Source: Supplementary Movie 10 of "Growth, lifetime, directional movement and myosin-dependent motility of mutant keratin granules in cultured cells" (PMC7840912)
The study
The authors film human mammary adenocarcinoma MCF-7 cells that stably produce a fluorescent keratin 14 mutant (EYFP-K14R125C), which is linked to the blistering skin disease epidermolysis bullosa simplex and forms spherical granules in the cytoplasm. They track single granules to measure how they behave over time, and test treatments that might alter this.

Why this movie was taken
To view keratin granules and actin together in one cell before and after a myosin II inhibitor. EYFP-K14R125C is the green/yellow signal (mutant keratin); LifeAct-RFP, transiently transfected, is red (actin). Single panel, confocal projection of 4 focal planes (1.5 µm in total), 3 frames per min, clock from 00:00 to 33:00 min. The cell is in normal medium for about the first 7 min; the medium is then replaced by medium with 20 µM para-nitroblebbistatin, as labelled in the frames. Scale bar 10 µm.

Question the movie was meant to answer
How do the keratin granules and the actin signal behave relative to each other, and does either change after the inhibitor is added?

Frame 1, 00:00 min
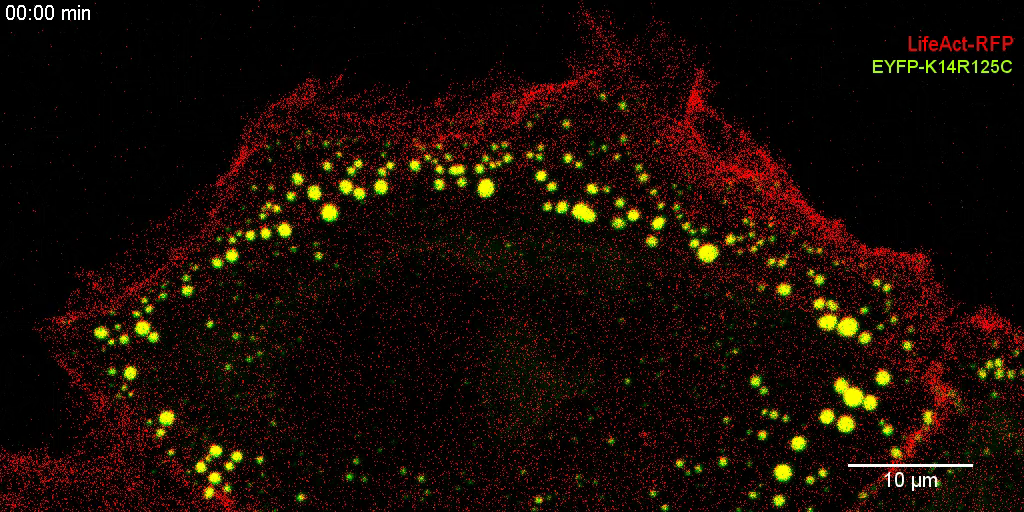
This MCF-7 cell is extending a broad, actin-rich lamella while its mutant keratin is held in granules instead of forming an extended filament network. The R125C substitution lies at the start of keratin 14's rod domain and disturbs filament assembly, so the protein collects into spheres. Earlier work on such mutants describes a cycle: granules form near the cell edge, drift inward, grow and fuse, then dissolve, returning subunits to the soluble pool. Actin polymerises at the margin and flows rearward, and myosin II contracts the network farther back, so either could carry granules inward. Para-nitroblebbistatin blocks myosin II's motor cycle and will test how much of this depends on contractility.

The cell is still untreated. LifeAct-RFP is concentrated in the ruffled, spiky free margin and along an apparent border with a neighbour. EYFP-K14R125C granules form an arc just behind this margin, mostly small toward the edge and larger farther in, with few deeper in the cell. That gradient fits peripheral birth and growth during inward transport, though one frame cannot show motion. Several large granules touch, perhaps before fusing. Signal in both channels within granules may be EYFP bleed-through, so it does not establish an actin coat.

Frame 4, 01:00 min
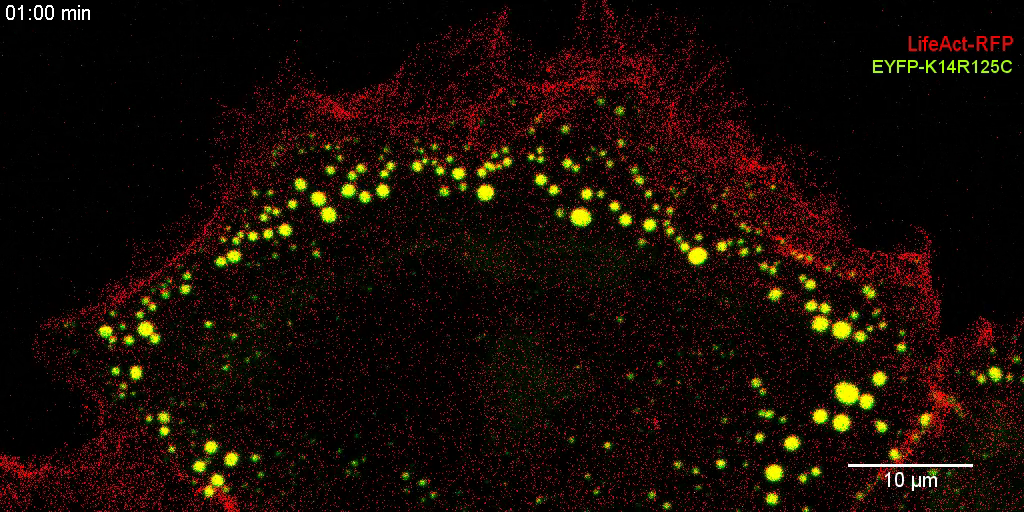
Before any inhibitor is added, the mutant keratin granules are already moving inward, which supports the peripheral-growth-and-transport reading. They drift smoothly, typically 0.2–0.4 µm over the minute at the front and about 0.7 µm, at most roughly 1.1 µm, on the right flank, but only about 0.1 µm at the left end. The lower right cluster shifts about 0.4 µm the same way as the right flank, so part of this asymmetry may be movement of the cell or specimen.

Actin changes faster. The margin pushes out thin, spiky protrusions, while the dense LifeAct-RFP fold on the right flank sweeps inward by a few micrometres, spreads and fades, its rear reaching the outermost small granules. That is probably a ruffle folding back and disassembling, so its speed need not equal the retrograde flow beneath it.

Two touching groups of large granules have merged, and the elongated one has nearly rounded up, consistent with deformable, partly fluid aggregates. At the arc's inner edge a few granules dim and vanish beside bright neighbours, either dissolving or leaving the focal slab. Faint specks appear beneath the receding fold, possibly newly formed granules or ones entering focus.

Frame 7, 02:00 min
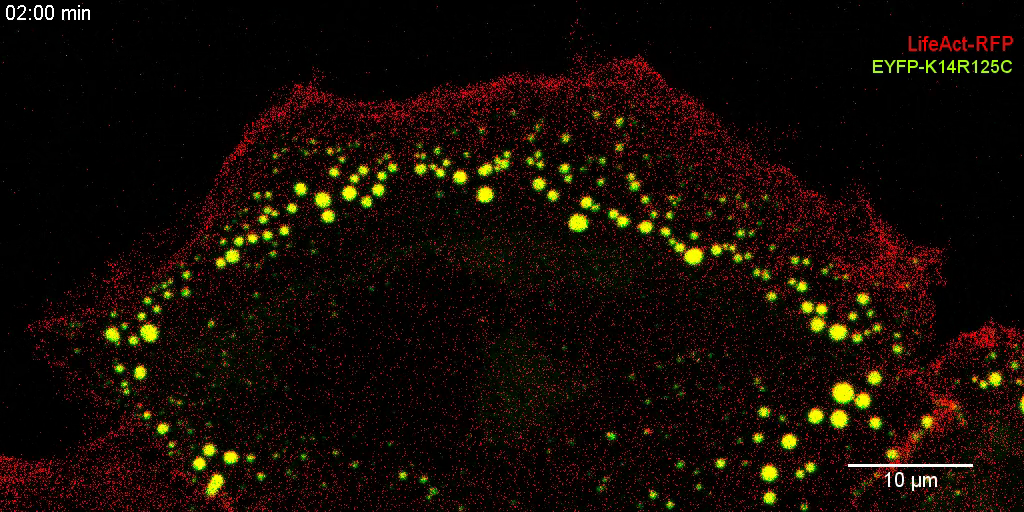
The keratin granules keep creeping inward at a steady pace while the actin margin ahead of them is remodelled much faster, so edge ruffling does not seem to set their speed. Before the inhibitor, most large granules move about 0.2–0.6 µm toward the cell interior this minute. Meanwhile, the frontal spikes are swept aside or withdrawn, leaving a smoother, thin actin rim and more even LifeAct-RFP behind it. The right flank does the opposite, throwing up spikes and then a ruffle that fills the notch in its edge. Slower actin flow deeper in the lamella could still carry the granules.

Coarsening continues by fusion: a touching pair beneath the right-flank ruffle becomes a single granule within 20 seconds, a small granule on the left flank joins its larger neighbour, and two near the lower left border draw into one elongated body. Inward flow into a shrinking perimeter probably crowds granules together, promoting these contacts. The granules beneath the earlier right-flank fold persist and drift inward, although their origin remains unclear.

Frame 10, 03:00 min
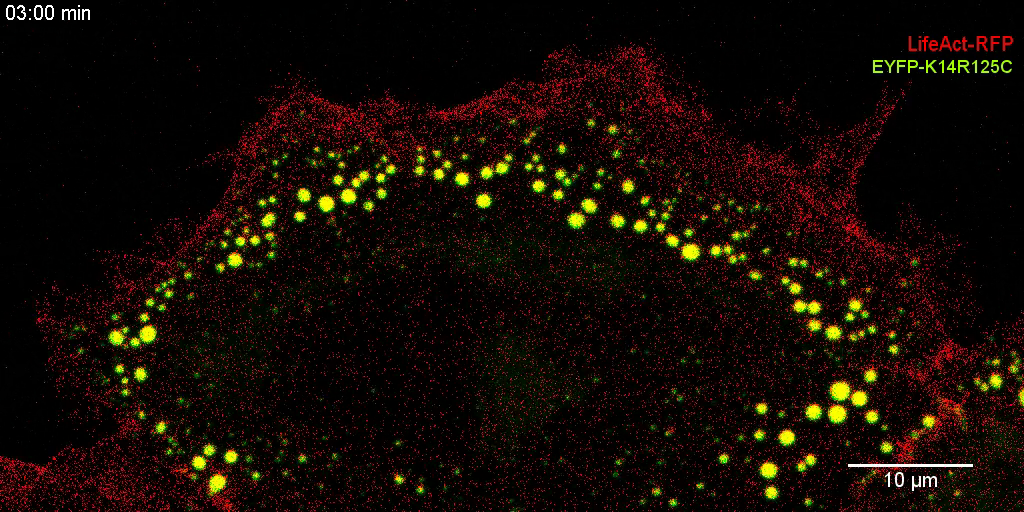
The granules still drift inward separately from the ruffling above them. Two small ones near the right-flank edge barely move while dense LifeAct-RFP remodels around them, and most larger ones shift only about 0.2–0.8 µm. Ruffles are therefore unlikely to drag them; ventral or deeper actin could still do so.

Around the free margin, actin protrudes and folds back simultaneously. The right flank throws out a tapering projection several micrometres long, mostly present within 20 seconds. That seems fast for tip growth alone, so it is probably a raised ruffle swinging outward or into focus. At the front, the smooth rim breaks up as part of the actin band moves rearward and new membrane pushes out beside it.

Fusion keeps enlarging some granules: a touching pair on the right flank becomes one body, and the elongated body near the lower left border rounds up, again fluid-like. Loss at the inner edge removes others. At the left front, the lower of two large neighbours shrinks from about 1 µm to nothing in a minute while the one above it hardly changes size, so it did not simply fuse with it. Dissolution is the likelier reading, although rising out of the slab could look similar. Myosin II is not yet inhibited, so this remains baseline.

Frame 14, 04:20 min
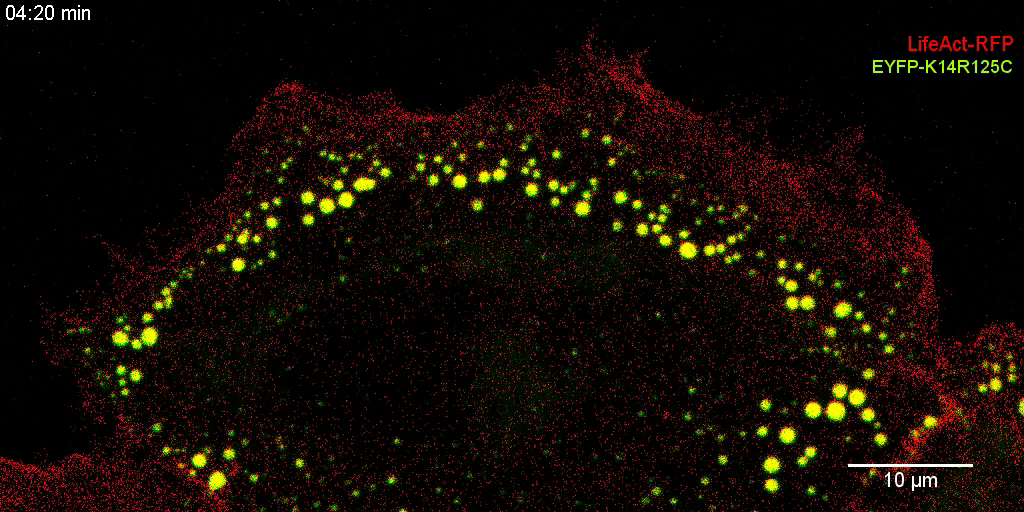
Keratin granules keep moving inward even where the cell's edge is moving outward, which further separates their motion from edge ruffling. On the right flank, the tapering projection shortens to a faint stub and an actin-rich lamellipodium fills the notch beside it with a smooth, convex front. The small granules just behind it nevertheless drift inward, the fastest by about 1 µm in 80 seconds, including one that had barely moved earlier.

Speed depends on depth: the fastest small outer granules at the front also travel about 1 µm, while several larger inner ones shift only 0.1–0.6 µm. This fits actin retrograde flow slowing toward the cell body, though size-dependent drag could contribute.

Fusion continues: two right-flank granules merge within about a minute and begin rounding up, and a large front pair becomes one. At the same time the arc loses large granules from its inner edge. One at the right front shrinks from about 1.2 to 0.7 µm and is then gone, and another at the middle of the front is down to about 0.8 µm, while their neighbours stay bright and full-sized. Dissolution would produce this, and it is happening with myosin II still active; slow exit from the 1.5-µm slab is the alternative.

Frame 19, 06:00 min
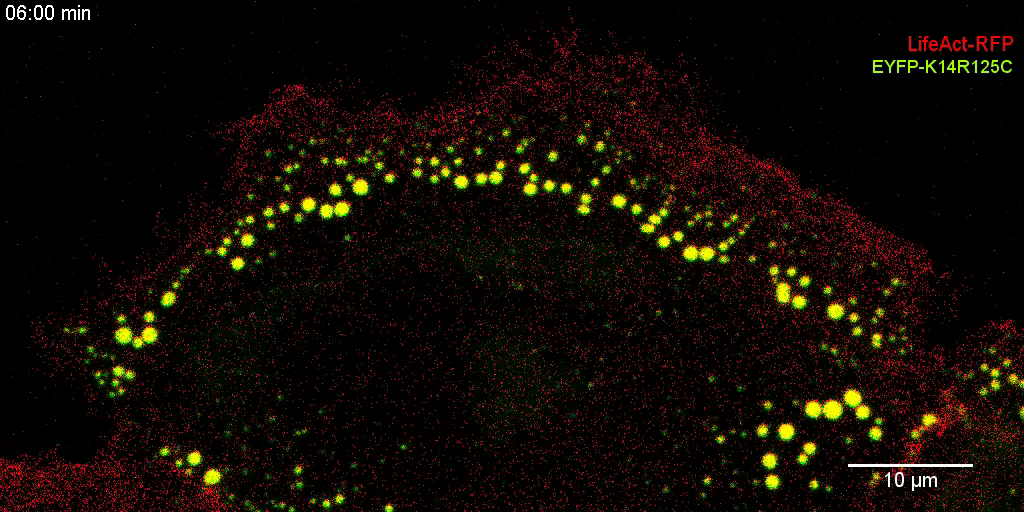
The granules keep moving inward at their own pace, still before the inhibitor, while the actin margin behaves in opposite ways along one flank. On the right, a stub of the tapering projection briefly lengthens again, then is lost within about 20 seconds as the front straightens into a smooth actin-rich edge. Below it, the convex lamellipodium collapses and its dense LifeAct-RFP band fades, probably as the sheet folds back and its actin network disassembles. The small granule just behind that edge nevertheless drifts only about 1 µm in 100 seconds, and the larger ones less. Across the arc, mean granule speed is about 0.33 µm/min, down from nearly 0.5 in the first minute, so the untreated baseline is not constant.

The shrinking granule at the middle of the front disappears by about 05:00, a second clear loss at the inner edge. Faint specks of mutant keratin appear near the right-flank edge and some brighten, consistent with peripheral assembly, though entry into the focal slab remains possible.

Coarsening continues. One touching pair at the right front forms a single round granule within about a minute; another pair on the right flank is still elongated, caught partway through fusion. Two left-flank neighbours also merge. Rounding takes tens of seconds, suggesting a viscous, deformable material rather than rigid aggregates.

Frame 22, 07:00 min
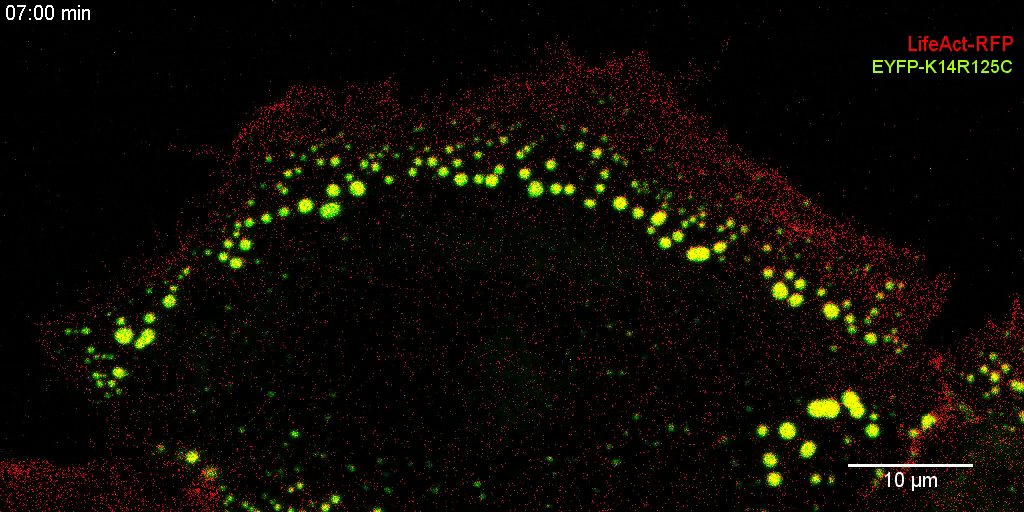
The mutant keratin granules coarsen in a burst of fusions while still drifting inward, and no inhibitor label has appeared yet. At least six touching pairs join around the arc and in the lower right cluster. A small right-flank pair becomes one round granule within 20 seconds, whereas several large pairs are still elongated and the larger body caught mid-fusion earlier takes most of the minute to round up. Slower rounding of larger bodies is what surface tension working against viscosity would produce, strengthening the fluid-like reading.

Actin again moves the other way: the collapsed right-flank notch refills with a thin lamellipodium that advances about 2 µm and gains LifeAct-RFP. Granules just behind it still drift inward by roughly 0.4–0.7 µm, so protrusion does not carry them outward.

One large granule near the lower left border fades abruptly as faint specks appear deeper in the cell; a focus shift is likelier than sudden dissolution.

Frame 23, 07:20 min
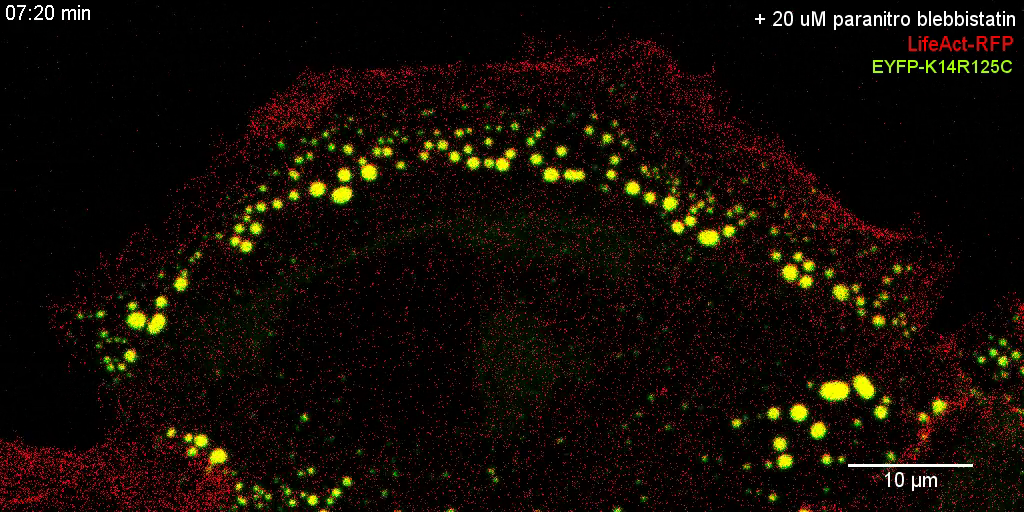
Medium with the myosin II inhibitor has just been added, but the granules show no drug response yet. Nearly everything, including the lower right cluster, shifts together by about 1.5 µm, so the medium exchange moved the specimen; this is not granule transport. Without that shift, most granules keep their spacing and have moved only a few tenths of a micrometre at most, too little over 20 seconds to say whether inward drift has slowed.

Fusion goes on: the two large bodies in the lower right cluster lose their waists and become ovals, and a touching pair at the front joins into one elongated body. Surface tension driving this relaxation would not require myosin II.

LifeAct-RFP gathers into a denser rim at the front left and right flank, where part of the edge retracts by about 1 µm; the earlier ruffling could do this too. The lower left granule that faded is bright again, supporting a focus shift rather than dissolution.

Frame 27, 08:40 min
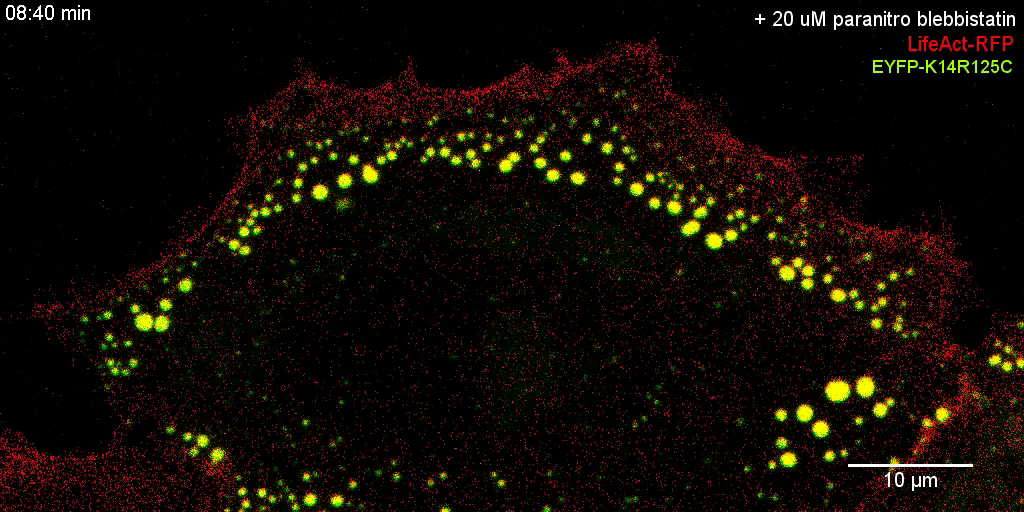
Within about 80 seconds of adding the myosin II inhibitor, the mutant keratin granules are still drifting inward, so transport has not stopped, but it may already be slower. Much of the 0.3–0.5 µm they move is shared by the lower right cluster and lower left granules, as if the specimen were still settling after the medium exchange. With that common shift removed, mean granule speed is about 0.23 µm/min, against about 0.3–0.4 before treatment.

The actin margin changes more. The left flank draws in by 2–3 µm, leaving a thin, concave LifeAct-RFP rim, and the front becomes scalloped between pointed tips. Arcs like these suggest membrane under tension between adhesions, so contractility may not yet be fully blocked; the medium change or ordinary ruffling could contribute. The right flank instead spreads a thin sheet that then gains actin at its edge.

Fusion and rounding persist: the two lower right ovals become nearly spherical, and a right-front pair joins. The large left-front granule formed by the last fusion dims to less than half within about a minute and shrinks from about 1.4 to 0.9 µm while its neighbours stay bright. A focus shift and dissolution are both possible.

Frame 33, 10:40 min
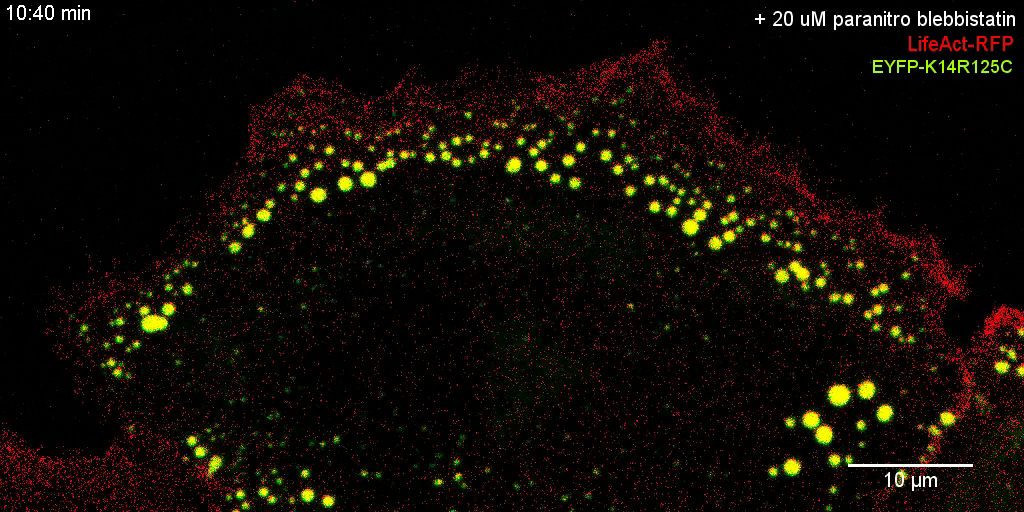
The keratin granules now drift more slowly than before treatment, about three minutes after the medium change. Mean granule speed across the arc is about 0.29 µm/min, below every earlier untreated stretch (0.33–0.48), and most large inner granules move only 0.1–0.5 µm inward in two minutes. Loss of contractile pull on the inner actin network could explain this, but the baseline was already declining and the medium change itself is uncontrolled.

Actin at the edge stays lively. The thin right-flank sheet collapses within 40 seconds, and a dense LifeAct-RFP rim then forms at the notch; the neighbour raises a bright ruffle, while the left end broadens again. Ruffling therefore continues, as expected if actin polymerisation drives it.

Fusion also survives: the large left pair joins after about 10:00 and remains oval, while a small lower-right granule is absorbed by its partner, which then rounds up. Neither merging nor rounding seems to need full myosin II activity. Loss at the inner edge continues too: the dimmed left-front granule shrinks further and is gone by about 10:00 without recovering, which favours dissolution over a passing focus shift.

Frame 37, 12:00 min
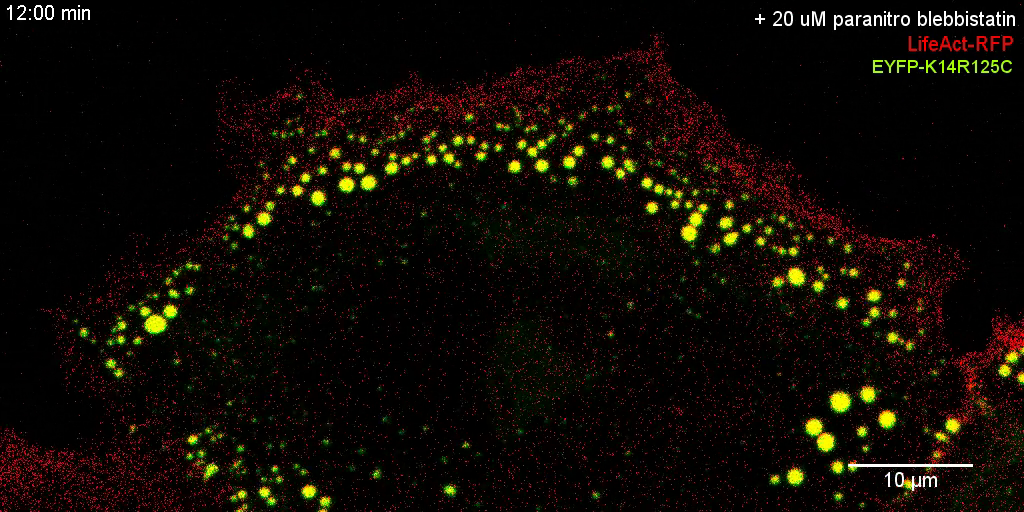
The granules are still being carried inward about five minutes after the inhibitor was added, and still slowly: mean speed across the arc is again about 0.29 µm/min, below the untreated values. On the right flank they drift a steady 0.5–0.6 µm in 80 seconds, whereas most of the large front and left granules move only 0–0.3 µm. The lower right cluster and a granule at the neighbour's border also shift toward the cell's base by a similar amount, so part of the right-flank motion may be the cells or specimen moving locally.

Actin protrusion continues without much folding back. The slanted LifeAct-RFP rim on the right flank spreads into a broad sheet with a smooth front and sharp corner, and the left shoulder extends by about 2.5 µm. Actin polymerisation would explain this; reduced contractile pull may help, but baseline edges also spread.

Fusion proceeds: three right-flank pairs become single bodies, one within about 40 seconds, and the large left oval rounds up. This again argues that myosin II is not needed to drive merging. A large inner granule on the right flank shrinks from about 1.1 to 0.8 µm beside neighbours that keep their size, so removal also carries on under the inhibitor.

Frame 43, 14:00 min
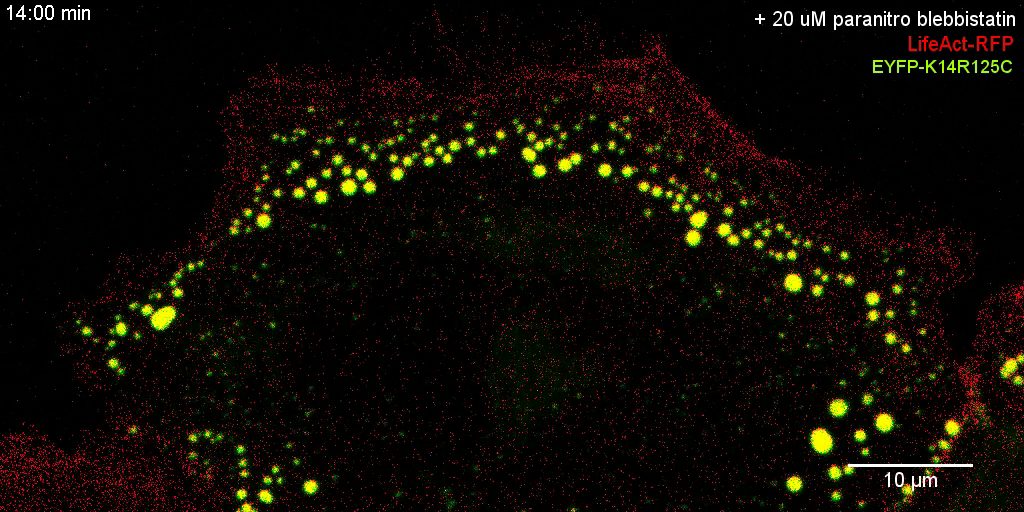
About six to seven minutes into myosin II inhibition, inward transport of the granules continues but is slower still. Mean speed across the arc is about 0.24 µm/min, well below the untreated range. Many outer right-flank granules move about 0.4–0.7 µm in two minutes, roughly half their best baseline rate, while the larger ones behind them shift only 0.1–0.5 µm. The depth gradient remains, so polymerisation-driven actin flow could still be carrying them.

Meanwhile, the front sends a thin sheet about 2 µm past its dense LifeAct-RFP rim, which becomes more diffuse. On the right flank the sheet spreads, narrows to a point and broadens again; the neighbour loses its bright ruffle, then advances a rounded lobe. Protrusion therefore persists without full myosin activity.

Two large pairs, at the left and lower right, join around 13:20 and are still oval, consistent with slow viscous rounding. At the inner edge, the shrinking right-flank granule dwindles from about 0.8 to 0.5 µm and is gone by 14:00, and others at the right front fade as well. A steady loss of size beside stable neighbours suits dissolution, though exit from the slab is not excluded.

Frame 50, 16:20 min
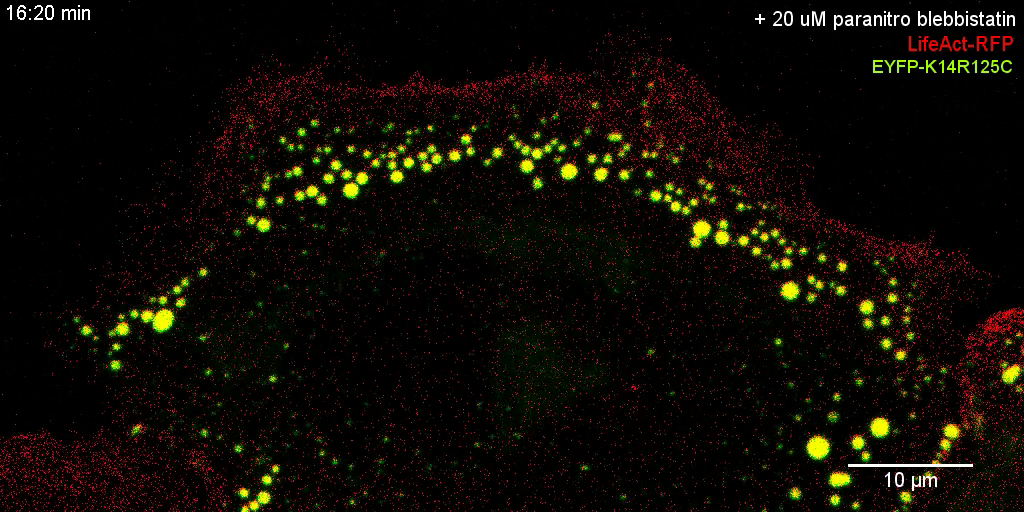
The granules are still moving inward about nine minutes into myosin II inhibition, now clearly enough that full contractility seems unnecessary. Outer granules at the front move about 1 µm in 140 seconds, right-flank ones 0.6–0.8 µm, and those at the left end only 0.1–0.3 µm. Mean speed recovers to about 0.31 µm/min, but the lower right cluster moves about 0.6 µm too, so much of that gain is shared movement. Relative to one another the granules remain slower than before treatment.

Actin keeps protruding: a thin sheet fills the concave left flank, the pointed front-right corner broadens, and the neighbour's lobe becomes a rounded, LifeAct-rich edge. Polymerisation at these margins could still feed the slow retrograde flow carrying granules.

A front pair fuses and becomes nearly round by about a minute later, the left oval shortens toward a round shape, and a lower-right pair joins. Meanwhile, a large left-front granule shrinks from about 1 to 0.7 µm and all but disappears, and one large lower-right granule and several lower-left ones dim gradually over two minutes, while neighbours stay bright. This suits dissolution, but rising out of the slab could look the same.

